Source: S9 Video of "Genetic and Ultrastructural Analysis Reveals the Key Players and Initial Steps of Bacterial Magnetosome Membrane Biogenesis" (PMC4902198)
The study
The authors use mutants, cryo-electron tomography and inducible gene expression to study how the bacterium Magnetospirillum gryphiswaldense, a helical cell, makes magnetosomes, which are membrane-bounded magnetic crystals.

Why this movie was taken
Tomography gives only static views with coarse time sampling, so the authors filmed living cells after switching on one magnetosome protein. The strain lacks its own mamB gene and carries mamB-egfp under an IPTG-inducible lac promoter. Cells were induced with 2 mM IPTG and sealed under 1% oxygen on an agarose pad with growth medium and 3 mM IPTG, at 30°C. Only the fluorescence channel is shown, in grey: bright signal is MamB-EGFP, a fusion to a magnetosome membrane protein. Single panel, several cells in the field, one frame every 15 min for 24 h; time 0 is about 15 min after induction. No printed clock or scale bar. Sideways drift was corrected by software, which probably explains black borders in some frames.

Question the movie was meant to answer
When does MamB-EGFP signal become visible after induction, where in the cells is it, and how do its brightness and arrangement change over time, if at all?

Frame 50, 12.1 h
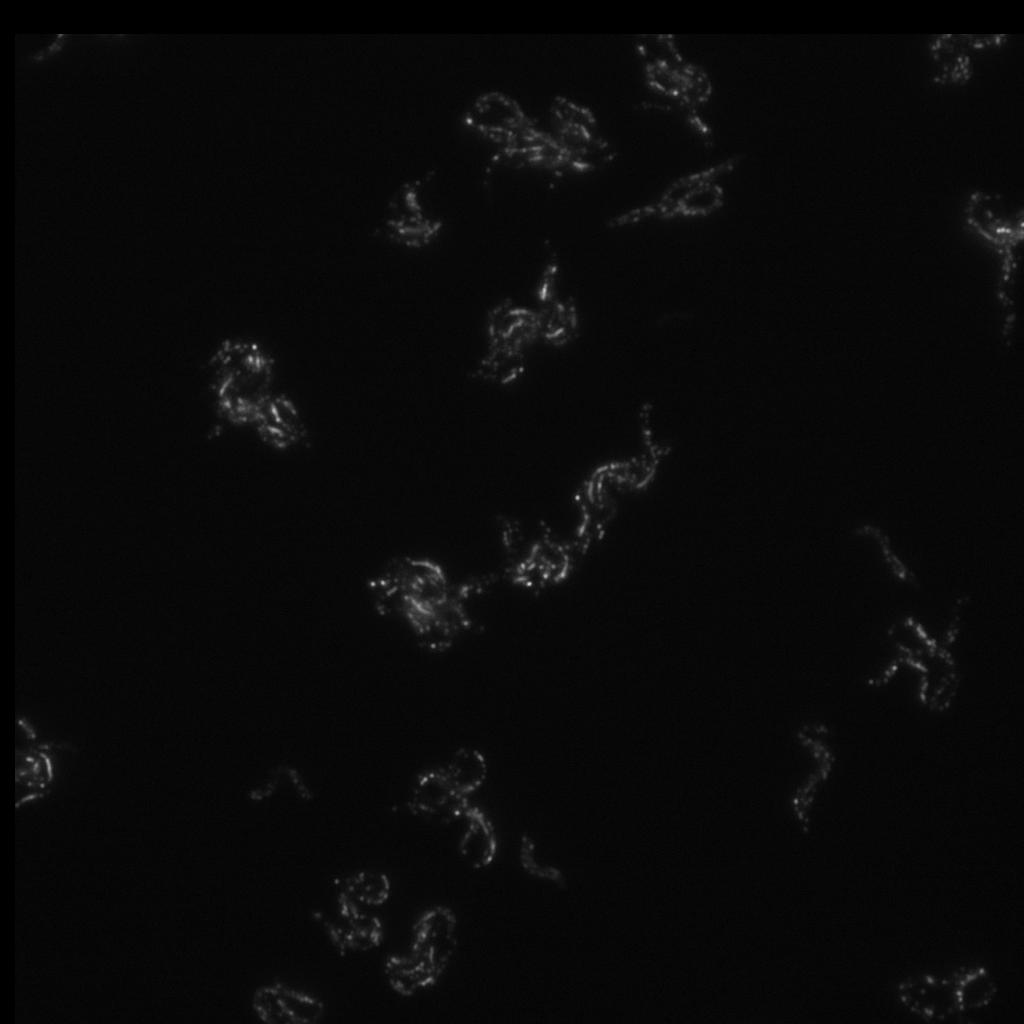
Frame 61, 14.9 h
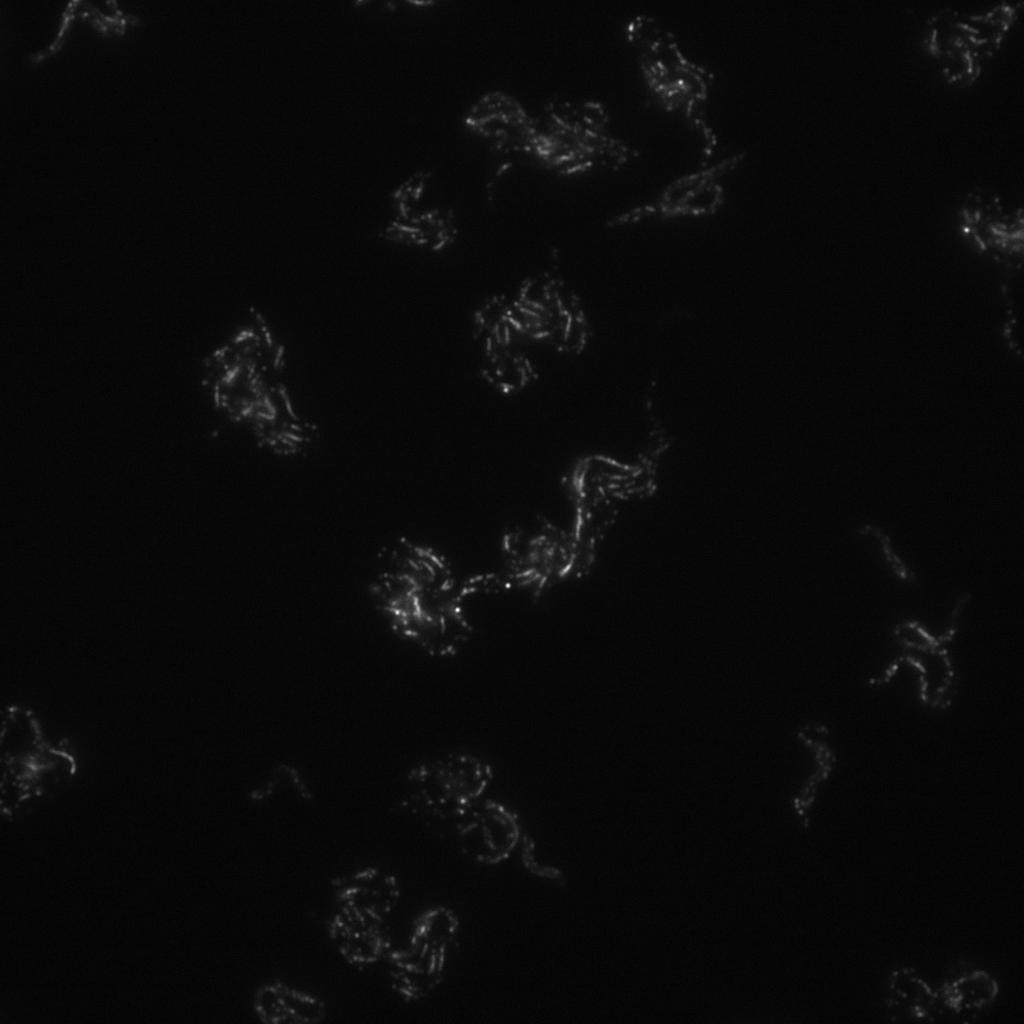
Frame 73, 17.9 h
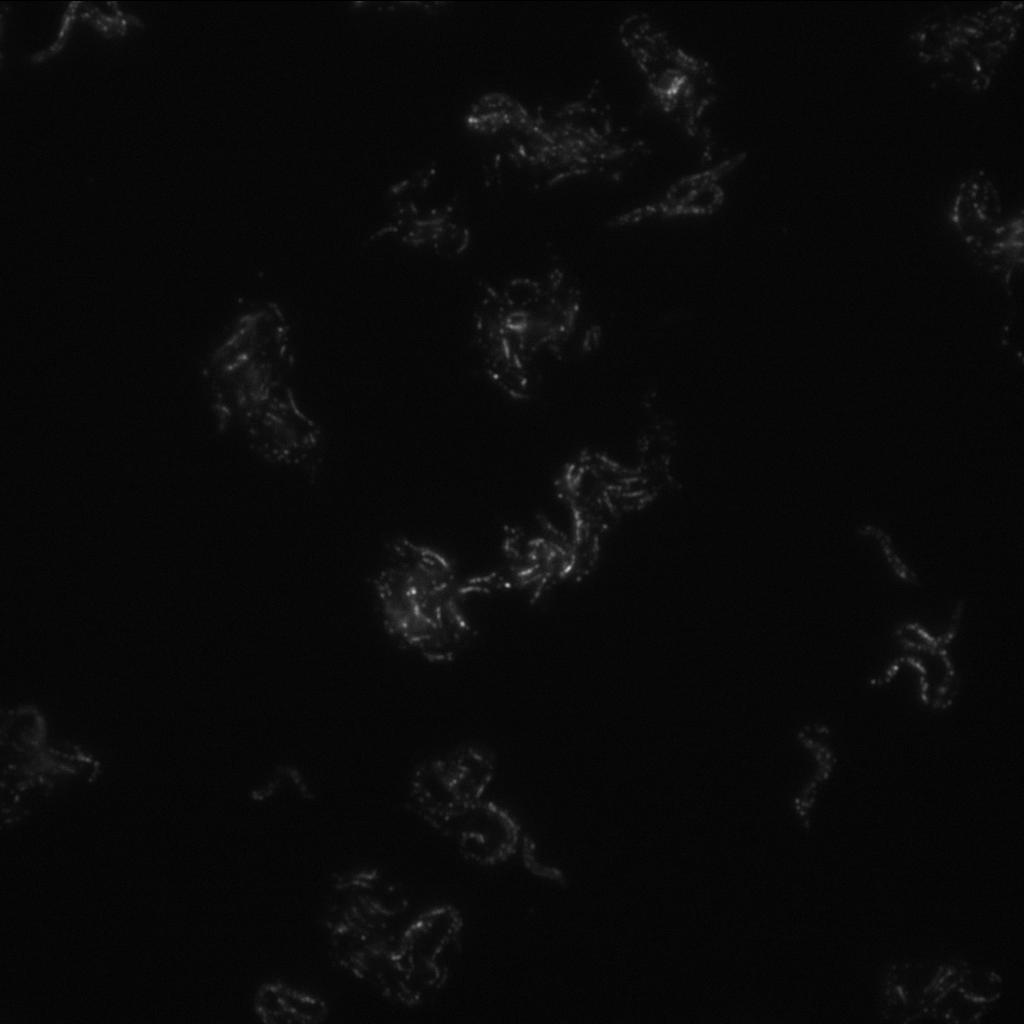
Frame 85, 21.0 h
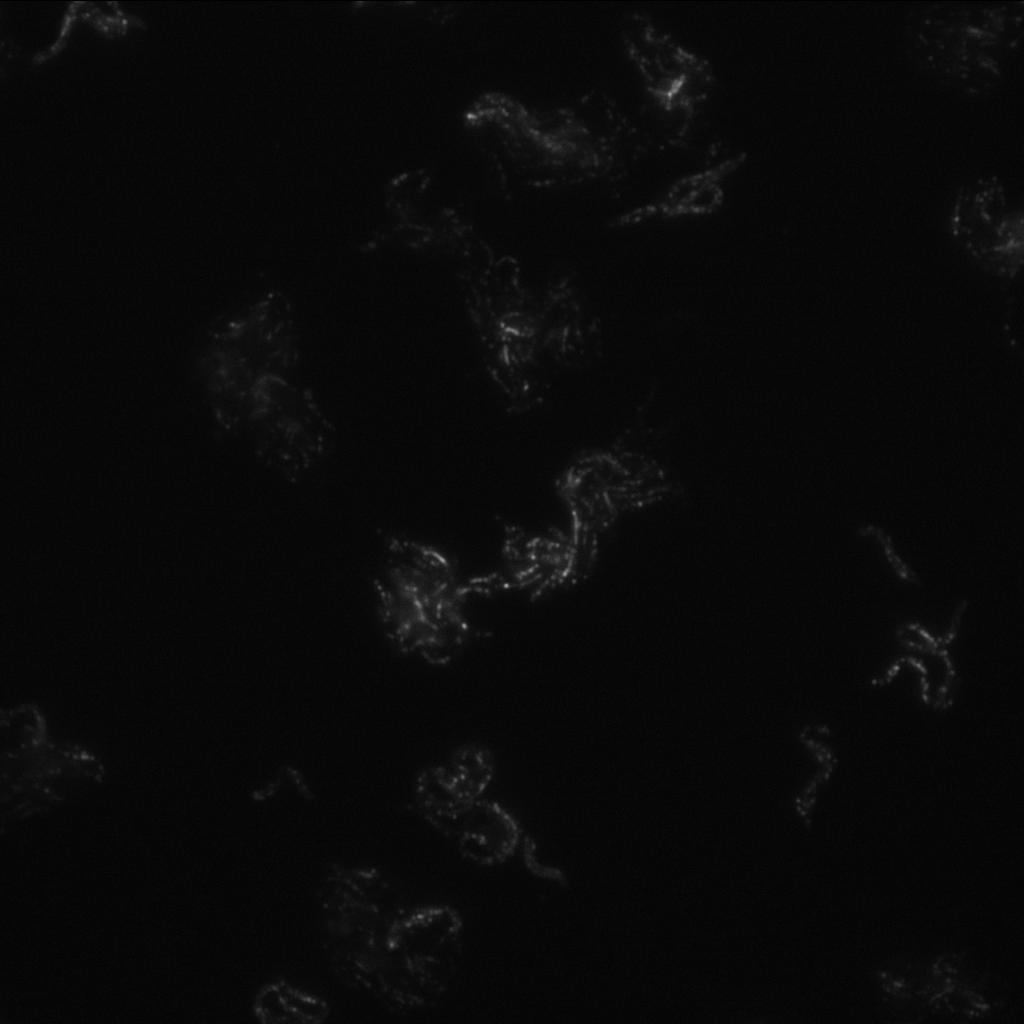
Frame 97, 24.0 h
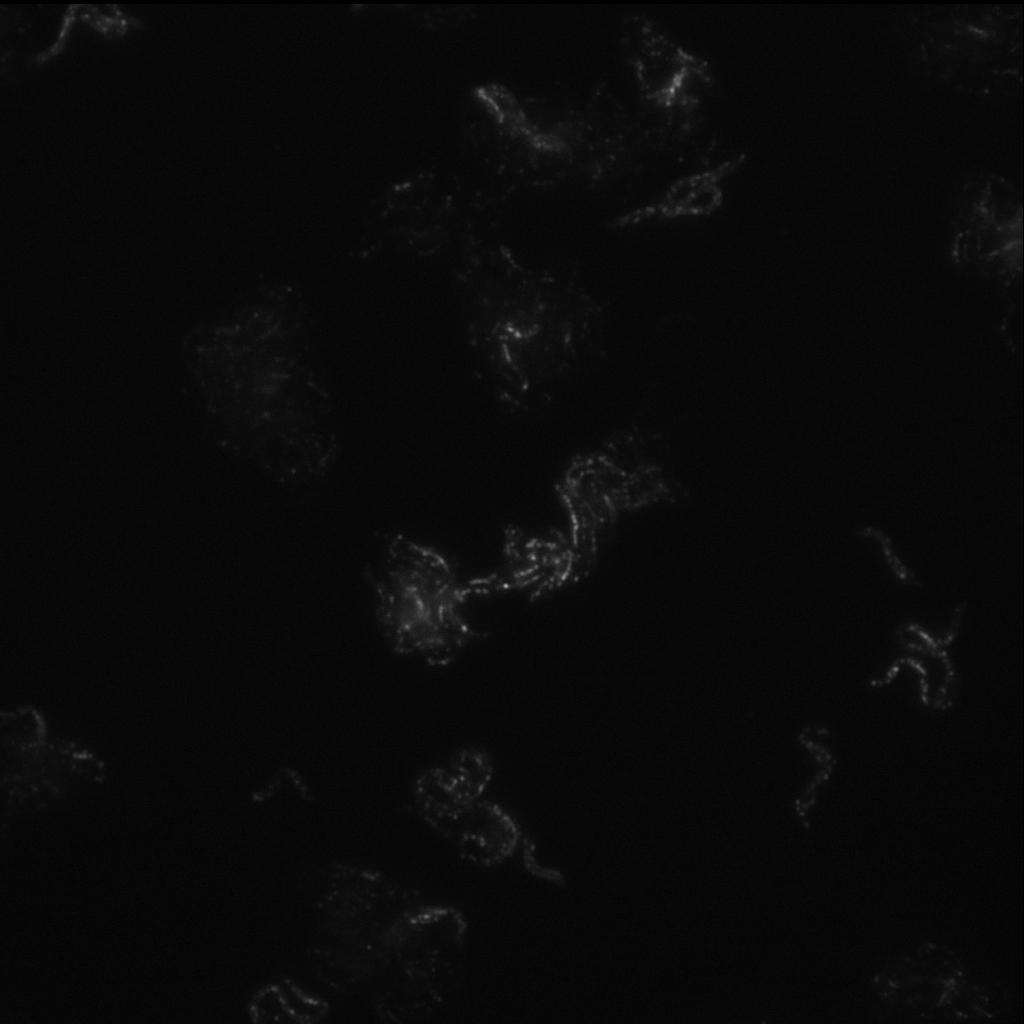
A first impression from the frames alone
Arrays appear to revert to scattered weak foci as MamB-EGFP falls. Seen: these groups are full of short rods at about 14.4-15.7 h. As they dim the rods become fewer, and by 22.5-24 h mostly weak points and haze remain. The diagonal pair, which stays bright, keeps its rods and long line. Inference: alignment may need a minimum density of MamB-bearing compartments, so dilution in growing progeny breaks arrays into separate sites, roughly reversing the 9-12 h assembly. Alternatives: dim gaps within a rod fall below detection, or piled-up cells defocus. The notes treat the fading as lost brightness and do not ask whether array formation is reversible.

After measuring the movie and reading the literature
Fading clusters lose rods; reversal not shown
In five of five clusters of dividing bacteria whose label fades after about 14 hours, fewer of the glowing spots are rod-shaped by 22-24 hours, but the movie cannot tell whether the protein chains come apart, are shared out and diluted, or are simply harder to see in crowded dim cells.

The decline in rods after about 14 h is real in these images, but its meaning cannot be settled, and no test here shows magnetosome arrays reversing into scattered sites.

Rod-shaped objects fall as a share of detected objects in 5 of 5 fading clusters: left 27% to 12%, small coil 20% to 11%, bottom-left 25% to 11%, upper-centre 26% to 18%, top-centre 24% to 15%. The 2 bright diagonal clusters also fall, 29% to 22% and 24% to 18%. Left keeps 11 of about 15 rods while objects rise from 53 to 88. Late frames are not rod-free: a dim rod stays on the left rim and bright rods remain in the upper-centre and the small coil.

Dimness alone probably does not explain it. With haze and compression added, dimmed bright frames keep a higher rod fraction than the real late frames in 4 of 4 clusters. Counts are less clear: a deficit in 3 of 4 at one threshold and 2 of 4 at a lower one. Over 30 min, rods leave no rod behind in 46% of 1795 observations in fading clusters and 30% of 886 in the bright pair.

Three tests went against stronger claims. Hysteresis, seen in 7 of 7 clusters at matched contrast (p=0.016), disappears when early cells are overlaid to mimic crowding (5 of 7, p=0.30), so it cannot be used against reversal. Two rods arising from one were found only 20 times in 1795, so cutting of arrays rests on one edge rod followed by eye and on the literature. Left total signal falls 44%, more than dilution allows, while non-expanding cells lose 4-31%, so bleaching or loss of label contributes.

The most likely account, about even odds, is continued growth with falling label: bright field shows the left cluster multiplying and chain sharing at division is known in this species. Crowding in depth and low contrast would exaggerate the loss. Active disassembly remains possible at about 15%. Why the signal falls is untested; oxygen-limited EGFP maturation in the sealed pad is one guess.

The paper already says arrays elongated, segregated and could still be seen in some cells after fading began at 14-15 h, and S10 Fig shows the faded endpoint. What is left is a measured decline without a cause. S10 Video is the same cluster, so there is no replicate. A second magnetosome marker in single-layer growth would decide whether compartments disperse.

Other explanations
(a) Array disassembly at low MamB (first reader's idea), about 15%. For: more rods turn into foci or vanish in fading than in bright clusters (46% versus 30%); fraction deficit beyond dimming (4 of 4). Against: rods persist in several dim places. My test of reversibility did not decide it: at matched focus contrast the descending phase is more linear in 7 of 7 clusters (p=0.016), but overlaying copies of early cells to mimic crowding raises the ascending fraction to 0.16-0.26, and descending is then higher in only 5 of 7 (p=0.30). The overlay did not reach late object density in most clusters. Matched on mean intensity, p=0.19, or p=0.63 with a permissive threshold. So hysteresis is not shown and reversal is not excluded.
(b) Detection limit, about 15% as sole cause: count deficit depends on threshold in left and absent in upper-centre. Against: fraction deficit in 4 of 4.
(c) Defocus and piling up, about 15% as sole cause: haze and crowded, granular bright field by 22-24 h. Against: blurred, dimmed frames gave fewer and longer objects than seen (left 32 objects, p90 19 px; real 68, p90 10 px). Uniform blur does not model cells at many depths.
(d) Bleaching, about 5% as sole cause: losses of 4-31% in non-expanding cells, so not negligible.

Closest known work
PMC4902198 (source, opened): nearest; same movie, reports fading and arrays still seen in some cells. Left as new: only the measured fall in rod fraction and its controls.
PMC5059902 (passages read): same species, MamC-EGFP; chains split evenly at division and move to midcell through MamK. Same: arrays shared at division. Differs: no fading or dispersal of label.
PMC5550748 (passages read): M. magneticum; static chains segregate equally, and scatter when MamK is deleted. Same: chain versus scattered. Differs: genetic cause.
PMC5760029 (passages read): simulated chain assembly and rupture in a field; no copy-number threshold for disassembly in the passages returned.
GFP oxygen need: search abstracts only, not opened (PMC10623331, PMC3439463).

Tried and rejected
Fixed-threshold rod counts exaggerate the loss in dim frames. Simple dimming underestimates compression noise (LoG sd 0.23 versus about 0.39), so haze and JPEG compression were added. My earlier argument from up/down hysteresis was withdrawn after the crowding overlay (p=0.30). My earlier wording that arrays are shown to be cut and shared was withdrawn: 20 of 1795 two-rod outcomes. Overlay of flipped bright copies stays rod-rich but is a crude model of piling. Edge-rod trace is unreliable. A check gave no output; rerun as a check. Printed scale bars not used for lengths. Four searches for array dispersal by dilution or inheritance found none among returned titles and openings; a check was another such search with no match, and a check looked for induced chain assembly.

